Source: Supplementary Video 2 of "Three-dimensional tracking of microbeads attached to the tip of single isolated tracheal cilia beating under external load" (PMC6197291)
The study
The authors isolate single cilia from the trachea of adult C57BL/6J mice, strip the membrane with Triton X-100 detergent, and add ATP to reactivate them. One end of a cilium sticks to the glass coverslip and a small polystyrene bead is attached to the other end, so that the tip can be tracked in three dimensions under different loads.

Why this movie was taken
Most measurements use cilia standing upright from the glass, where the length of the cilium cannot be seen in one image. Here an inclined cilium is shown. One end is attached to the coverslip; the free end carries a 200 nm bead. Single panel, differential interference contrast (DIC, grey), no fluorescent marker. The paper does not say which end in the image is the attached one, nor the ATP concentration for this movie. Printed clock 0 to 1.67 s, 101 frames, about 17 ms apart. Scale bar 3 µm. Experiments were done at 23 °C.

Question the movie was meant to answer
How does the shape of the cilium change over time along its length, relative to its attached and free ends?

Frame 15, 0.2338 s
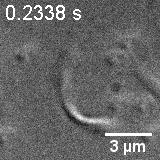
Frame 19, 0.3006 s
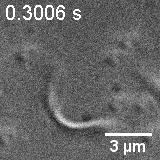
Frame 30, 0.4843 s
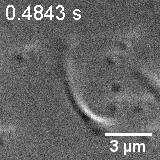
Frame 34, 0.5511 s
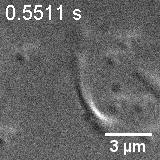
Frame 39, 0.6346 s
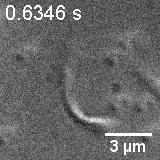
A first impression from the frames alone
The travelling bend stalls near mid-shaft in every return and never reaches the free end. Seen: in each slow return the tightest turn moves outward from about 2–2.5 µm to 3–3.7 µm from the lower end. It slows as it goes: about 1 µm in the first 70 ms, then about 0.5 µm or less in the next 70 ms. In no cycle does it exit at the tip; the next fast stroke removes it at about half the visible length. Known: in a typical ciliary recovery stroke the bend runs to the tip. Inference: dynein switching may fail to spread past mid-shaft in this detergent-treated, slow axoneme, or proximal switching may overtake the bend first. The notes call the bend travelling but do not remark on its arrest.

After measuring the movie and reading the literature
Cilium's return bend stops short of the tip
In one isolated mouse airway cilium, the bend formed in each of four slow return strokes travels outward only to a little beyond the middle of the visible length, and in the projected image the next fast stroke begins to straighten the shaft near the middle rather than at the base.

First, what could not be tested: the shape in 3D, the effect of bead or ATP, dynein activity, and repetition in another cilium. The paper's only other movie has no traceable centreline.

One demembranated mouse tracheal cilium, attached at the lower right, beats about 2.4 times per second. The first reader said the bend of each slow return stalls near mid-shaft and never reaches the free end. The movie is stable, and phase-averaging shows the faint distal part and a tip blob at about 6.8 µm.

My first fitter agreed with the reader but pulled synthetic exiting bends back to mid-shaft, so I dropped it. A path trace that locates half the total turn follows exiting bends correctly beyond about 2.9 µm. With it, the bend ends at 3.9-4.2 µm, about 55-62% of the visible length, and does not exit in 4 of 4 returns.

Is it a stall? The evidence is mixed. For: beyond about 3.5 µm the phase of the curvature is flat, so curvature there rises and falls in place instead of travelling; and the advance slows in 4 of 4 returns. Against: a clear near-stop is seen in only 1 of 4, and the tangent at 5 µm is still turning when the stroke begins. The tangent shows a small delayed motion to 5.5 µm. The authors' direction, base to tip, is right; the strong bend stops short.

How is it undone? In the return, the base turns first (4 µm lags 1.5 µm by 54±9 ms, n=4). In the fast stroke the shaft at 3.5 µm straightens 21±3 ms before 1.5 µm in 3 of 3 complete strokes; blurred synthetic strokes show this is not made by the tracer. That speaks against a proximal switch overtaking the bend. But beyond 3.5 µm the order reverses in 2 of 3 strokes, and the tangent at 6 µm shifts briefly by about 4-13° as the stroke starts, so a small, fast exit cannot be excluded at 17 ms per frame.

Cause is untested. A fixed C-shape, as in resting mouse respiratory cilia, contributes. The source reports the direction of travel but I found no curve measurement of this cilium in its text, legends or Figures 1-3. The nearest curve analysis, in Chlamydomonas axonemes, describes steady propagation. Several cilia traced in 3D at 300 frames per second, with and without the bead, would decide.

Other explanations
(1) Switching fails to spread past mid-shaft. For: flat curvature phase beyond 3.5 µm, similar end position in four cycles, near-stop in cycle 1. Against: distal tangent still turning, 3 of 4 cycles without a clear stop. About 0.3. Mechanism untested.
(2) Next stroke begins before the bend finishes its run. For: t50 still advancing 0.45-0.70 µm in the last 67 ms in 3 of 4. Against: flat curvature phase. About 0.3.
(3) Proximal switching overtakes the bend from behind. Against: 1.5 µm falls after 3.5 µm in 3 of 3 complete strokes. About 0.05.
(4) Projection, focus or DIC shear artefact, or a quick unresolved exit in the 3-4 frame fast stroke. For: faint distal end, no z data, 17 ms frames, tangent at 6 µm changes briefly at stroke onset. Against: tip blob visible throughout, and visible length is similar to the roughly 5-7 µm between beads in the confocal legend (different cilium). About 0.3.
(5) Tracer bias. The first spline fitter gave the reader's 3.3-3.5 µm plateau but failed the exit control and was dropped. The replacement passes beyond about 2.9 µm at phase-average noise. Remaining about 0.05.
A static C-shape (mean curvature about 0.2-0.5 per µm from 2 to 6 µm) contributes under all of these. Bead drag on the tip is untested.

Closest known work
PMC6197291 (source, opened): nearest. Same movie; base-to-tip propagation stated, extent not measured.
PMC4924999 (opened at passages): isolated Chlamydomonas axonemes; static curvature plus a fundamental mode whose phase falls about linearly, read as steady propagation. Same decomposition; different here: curvature phase goes flat beyond about 3.5 µm.
PMC11312401 (opened at passages): isolated mouse tracheal cilia with ATP and cAMP; frequency, amplitude and stroke times; no curvature along length in the passages read.
PMC3555913 (opened, abstract): inactive mouse respiratory cilia are curved, which fits a static C-shape.
PMC9592896 (opened at passages): theory; static and dynamic curvature confound asymmetric beats.
PMC7817014 (opened at passages): DNAH11 proximal, DNAH9 distal in tracheal cilia; no bend position.
PMC12566158 (opened at passages): waveform of intact mouse tracheal cilia assessed visually.
Left as new: the end position and mid-shaft-first straightening in one airway axoneme. The search covered only open PMC titles and abstracts, and most papers were read only at passages.

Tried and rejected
Peak-of-curvature readout from a polar path: noisy, false peaks at the ends and near the tip blob. Regularised spline fit with peak curvature: clean 3.3-3.5 µm plateau but read exiting bends at true 4.3-5.0 µm as mostly 2.5-4 µm, with end-of-range outliers. Its mode phases, which advance continuously to the tip, disagree with the flat curvature phase of the accepted trace; not used, but noted as conflicting. Earlier idea that the whole bend retreats to the base: narrowed to 1.5-3.5 µm. Source Video 1: no centreline. Not run: t50 control at 3-frame noise; no 3D, no-bead or ATP data exist.

